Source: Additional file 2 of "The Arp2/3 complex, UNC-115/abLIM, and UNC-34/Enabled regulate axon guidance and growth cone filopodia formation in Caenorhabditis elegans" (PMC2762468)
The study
The authors use C. elegans mutants to test what actin-modulating proteins (the Arp2/3 complex, UNC-115/abLIM and UNC-34/Enabled) do in axon guidance and in growth cones of living animals.

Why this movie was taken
It is one of four time-lapse movies of VD motor neuron growth cones, one each for wild type and three mutants. This one is arx-7(ok1118M+): a homozygous deletion in the gene for the ArpC5 subunit of Arp2/3, in an animal with wild-type maternal contribution. The early L2 larva is anaesthetised with muscimol on an agarose pad. Green is GFP from the unc-25::gfp transgene, which labels the VD/DD motor neurons. VD growth cones were filmed while migrating between the ventral and dorsal muscle quadrants; the orientation of this movie is not stated. Single panel, wide-field fluorescence, one image every 120 s, clock in minutes at top left, 30 min in total. Scale bar 5 µm. The authors score dynamic projections less than 0.5 µm wide as filopodia.

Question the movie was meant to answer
How do the shape and protrusions of a VD growth cone behave over time in an arx-7 mutant?

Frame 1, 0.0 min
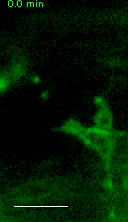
A VD motor neuron is sending its axon from the ventral nerve cord toward the dorsal cord, led by a growth cone crossing the lateral body wall between the muscle quadrants. VD axons normally read guidance cues such as UNC-6/netrin, and actin assembly in the growth cone turns those cues into protrusion. Arp2/3 nucleates branched actin, which supports sheet-like spreading and, in some growth cones, seeds filopodia, while Enabled promotes elongation of filaments. This animal lacks zygotic ArpC5, so the movie asks which protrusive behaviours persist when Arp2/3 is compromised; maternally supplied product may leave some activity. The unc-25::gfp reporter fills the cell and shows its shape, not its actin.

The growth cone is already spread and branched, several micrometres across, at the end of a thin, beaded axon. If that shaft leads back to the ventral cord, one lobe points dorsally, ending in a small knob, while a broader arm reaches sideways and tapers to a fine tip, narrow enough to be a filopodium if it proves dynamic. A thin process also extends from the opposite side. Dimmer areas within the cone probably mark thin or absent cytoplasm between thicker strands. So reduced Arp2/3 has not abolished protrusion here, but one frame cannot show whether these extensions are growing, retracting or stable.

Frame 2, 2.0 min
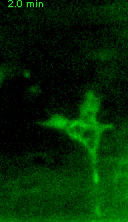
The growth cone keeps its branched form over these two minutes and reshapes mainly at its leading lobe. The small knob that leaned from that lobe has been lost or drawn in, leaving a blunter, fuller tip with no clear net advance; the axon beads shifted along with the cone, so the apparent displacement is drift of the animal, not migration. Local actin disassembly or retrograde flow could pull in such a bump while cytoplasm fills the lobe, though a tilt or focus change could also hide it.

The tapered sideways arm holds almost the same length, and the thin process opposite it is now seen to end a little over 1 µm from the cone. Neither has yet shown the growth or retraction needed to call it a dynamic filopodium. The dim gaps between the thicker strands persist, supporting real regions of thin or absent cytoplasm. With ArpC5 reduced, the cone therefore maintains broad lobes, probably helped by maternal product or Arp2/3-independent actin.

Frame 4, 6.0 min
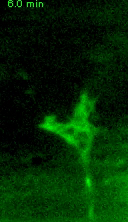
The growth cone is remodelling its edge without clear net advance: some protrusions shrink while others form, so actin turnover probably continues with ArpC5 reduced. Measured against the cone and axon, which drifted together, the sideways arm has lost much of its fine tip. By 4 min its dorsal-facing edge had pushed out a corner, which by 6 min is a distinct stubby bump. The bump looks too broad to score as a filopodium, whereas the shortened tip now behaves more like one.

The thin process on the opposite side faded by 4 min and is only a faint trace now, consistent with retraction or thinning, although leaving focus would look similar. The dorsal lobe grew a pointed tip, then its shoulder separated into a second, slender prong with dimmer cytoplasm between them. Either new filament growth or withdrawal of the intervening edge could produce this fork. Residual maternal Arp2/3, or other actin nucleators working with Enabled, may sustain these protrusions.

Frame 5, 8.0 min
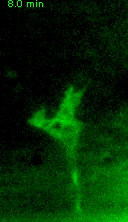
The growth cone keeps remodelling without advancing. Its dorsal tip and the nearest axon bead moved together, so that displacement is drift. Cytoplasm now fills most of the slot between the two dorsal prongs, leaving only a notch at the top, while the slender prong reaches slightly farther out and away from its neighbour. The fork therefore looks like a small web spanning two points, as if the membrane between them pushed forward. Residual maternal Arp2/3 or Arp2/3-independent actin could drive this.

On the sideways arm, the stubby bump has become a broad triangle with a sharp dorsal point, whose tip may be a new filopodium, while the arm's own end has shortened only slightly. The larger ventral gap has become shallower and smaller, but the gap nearer the arm persists. Cytoplasm may have spread into the former, although slight defocus could blur it. The thin opposite process is now barely a corner, favouring retraction.

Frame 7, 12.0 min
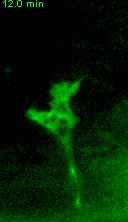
The growth cone now spreads its dorsal lobe sideways rather than moving it dorsally. By 10 min the narrow main prong had become a broad, square-ended sheet, and by 12 min its corner above the sideways arm bulged out over a narrower neck. Allowing for the drift shared with the axon beads, the lobe's front has not advanced. This looks like lamellipodial spreading, so sheet-like protrusion persists with ArpC5 reduced, perhaps on maternal Arp2/3 or other actin nucleators.

The slender prong beside it lengthened beyond that drift and now ends in a fine point, making it the strongest filopodium candidate so far; Enabled-promoted filament elongation could contribute. On the sideways arm, the sharp dorsal point disappeared by 10 min, leaving a straighter edge and blunter end, so that protrusion was transient.

The ventral gap is distinct again, extending toward the axon base, so its earlier shallowing was probably defocus rather than filling by cytoplasm.

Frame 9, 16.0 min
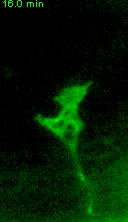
The growth cone turns its forked dorsal end into one continuous web, again without advancing: the lobe and its dorsal tip moved only as far as the axon beads, so that shift is drift. By 14 min the notch beside the slender prong had largely filled, and by 16 min a slanting edge runs across the lobe into the prong, leaving only a short fine tip. The prong was therefore mostly absorbed at its base by spreading membrane, not withdrawn, as when a lamellipodium advances along a filopodium. Residual maternal Arp2/3 or another nucleator could supply that sheet's actin.

The lobe's opposite corner extends into a small point over a narrower neck, which suggests local withdrawal of the neck edge alongside protrusion. The sideways arm keeps its length, but its blunt end thins and gains a tiny dorsal nub, too small to score yet. Its small gaps now look like one larger gap, probably through cytoplasmic rearrangement, though focus may contribute.

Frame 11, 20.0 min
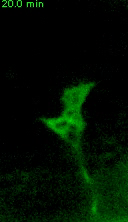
The growth cone trims its web on one side while holding its reach, so protrusion and withdrawal still roughly balance and it does not advance. The dorsal tip and the sideways arm's end moved about as far as the axon beads, again drift. The small point on the lobe's arm-facing corner was gone by 18 min, while the edge just dorsal to it filled outward, squaring the lobe. Local actin disassembly or retrograde flow could draw in the point as new assembly pushes the neighbouring edge.

The former prong is now a broad wedge with a short pointed tip, so the web that absorbed it has lasted rather than collapsing. By 18 min a dim, narrow point also stood above the dorsal edge beside the wedge. It is only a faint bump at 20 min, when the whole image is darker, so it could be a finger starting, retracting or lying out of focus. On the sideways arm, the dorsal nub vanished by 18 min, leaving a fine tip that is again a possible filopodium.

The dorsal lobe dims inside and a small gap in its neck becomes clearer, suggesting thinner cytoplasm, though the proximal axon also dims, so focus may contribute. Residual maternal Arp2/3 or other nucleators probably maintain the sheet.

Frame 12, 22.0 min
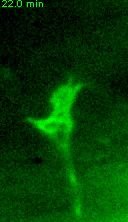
The growth cone re-forks its dorsal edge, as a dim bump there becomes a distinct spike, while still not advancing. The spike rises from the same place on the dorsal edge where a dim point was visible at 18 min and a fainter bump at 20 min, so it probably grew from an existing finger rather than starting now. A notch separates it from the former prong, which has narrowed from a wedge to a slender point. Bundled filaments elongating at the spike, perhaps with Enabled's help, while the web beside it withdraws would produce this shape. So the web that had absorbed the prong is partly undone, and sheet and finger forms interconvert with ArpC5 reduced. The whole image, background included, is brighter, but the spike has also brightened relative to the cone, which favours real growth or movement into focus.

The lobe's squared, arm-facing corner has become a rounded slope, suggesting local retraction. The sideways arm keeps its fine tip and moved with the axon beads, so that shift is drift. The internal gaps persist but look shallower, probably because of the brightness change rather than filling.

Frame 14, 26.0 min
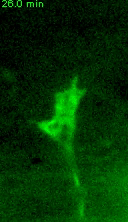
The growth cone now carries a persistent spike at the middle of its dorsal edge, its best filopodium candidate. The spike extended by about 0.4 µm relative to the cone body by 24 min, to stand about 1.2 µm above the edge, then held roughly that length to 26 min. It is about 0.4 to 0.5 µm wide, near the blur limit, and its brightness rose relative to the cone, so the image's overall brightness does not explain it. Filament elongation at its tip, perhaps with Enabled's help, probably drove the growth, though slight withdrawal of the web at its base may exaggerate the length. ArpC5 reduction has not prevented such protrusion.

The former prong held its reach to 24 min, then drew back slightly into a stubbier point while the spike stayed out, so neighbouring projections behave independently. The lobe's arm-facing corner squared off again and the neck edge below it filled out, consistent with renewed sheet assembly.

On the sideways arm, bright cytoplasm drew back from the fine tip by 24 min, but a faint thread reaches nearly as far as before, suggesting thinning more than full retraction. The cone as a whole still does not advance.

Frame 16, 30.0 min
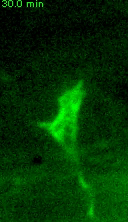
The growth cone ends the movie still remodelling in place, simplifying its dorsal fork while its sideways arm collapses to a finger. By 28 min the dorsal spike had broadened at its base, and by 30 min it and the former prong had merged into one wedge with a short point. Spreading membrane probably absorbed the spike's base, and its tip probably drew back slightly too.

The arm changed mainly after 28 min: its broad triangular end withdrew toward the cone, but a thin process still reaches about as far as the earlier faint thread. Withdrawal of the surrounding sheet, rather than tip growth, probably left this filopodium-like finger. Its gap is now less distinct, perhaps because the arm narrowed, though this frame is also brighter.

The axon beads shifted sideways farther than the cone, so they correct only approximately for drift. Over 30 min, protrusion and retraction persisted with ArpC5 reduced. The cone body hardly advanced along its path, but the dorsal tip ended roughly 1 to 1.5 µm farther from the axon, so the lobe lengthened modestly. Whether filopodia are fewer or shorter-lived than normal requires comparison with wild type.

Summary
A VD growth cone turns guidance cues such as UNC-6/netrin into local actin assembly and disassembly, which push out or withdraw its edge. Here zygotic ArpC5 is absent, though maternal product may remain, and cytoplasmic GFP reports shape, not actin. I assume the axon leads ventrally.

The cone starts broad and branched. By 6 min its opposite side process has faded and its dorsal lobe has forked. The lobe spreads by 12 min, and by 16 min a web has absorbed the fork, leaving a short point. A dim point above the dorsal edge at 18 min becomes a distinct thin spike at 22 min. It lengthens mainly by 24 min and merges into a pointed wedge by 30 min, as the sideways arm narrows to a finger.

The cone body hardly advances relative to the axon and nearby tissue, but the dorsal tip ends roughly 1 to 1.5 µm farther from the axon, so the lobe lengthens modestly. Bead movement or tilt could contribute.

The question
The movie answers this partly. This arx-7 growth cone stays spread and keeps remodelling, with lobes and webs dominating over a few short, slender projections. The spike is the best filopodium candidate: it stands about 1.2 µm tall at 24 min and is distinct for at least 6 min (22 to 28 min), or about 10 min with its dim precursor. The former prong is another. Widths near the 0.5 µm limit are blurred in wide field, and sampling every 2 min misses brief events.

In the paper's wild-type movie, the cone closes a gap of about 4 µm to the dorsal muscle edge within about 24 min and holds a lateral finger several micrometres long from 4 to 10 min. The arx-7 cone shows neither such advance nor so long a finger, but one animal of each cannot show what ArpC5 loss causes. Other work credits Arp2/3 with both lamellipodia and filopodia in C. elegans growth cones, with UNC-115/abLIM acting in parallel [PMC2987834], so UNC-115 as well as maternal Arp2/3 could sustain the protrusions seen here.

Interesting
1. The cone may be polarising dorsally. Its dorsal lobe lengthens while the sideways arm's reach falls by about a third (0 versus 30 min). This could be cue-driven selection of one branch before advance. Other work shows that UNC-6 and UNC-5 set the dorsal bias of VD protrusions and UNC-40 drives protrusion dorsally [PMC10464613, PMC11760026]. Confidence is moderate for shape, low for cause. Film longer with a fixed landmark, and test whether the bias is lost in arx-7 animals that also lack unc-5 or unc-6.

2. Fingers and sheets interconvert: a web absorbs the prong by 16 min, and the fork returns at 22 min where a dim point stood at 18 min. Fingers may template sheets, or sheet withdrawal may expose fingers. Confidence is moderate for the shape change, low for mechanism. Image an F-actin reporter and membrane marker every few seconds, and deplete maternal ARX-7 or remove UNC-34 or UNC-115.

3. Dim internal gaps recur through the movie although the cone reshapes. Similar gaps appear in the wild-type cone, so they are unlikely to result from ArpC5 loss. They could be thin cytoplasm, organelles excluding GFP, or true openings between branches. Confidence is moderate that they are real, low about identity. Combine a membrane marker with confocal z-stacks, or use electron microscopy.

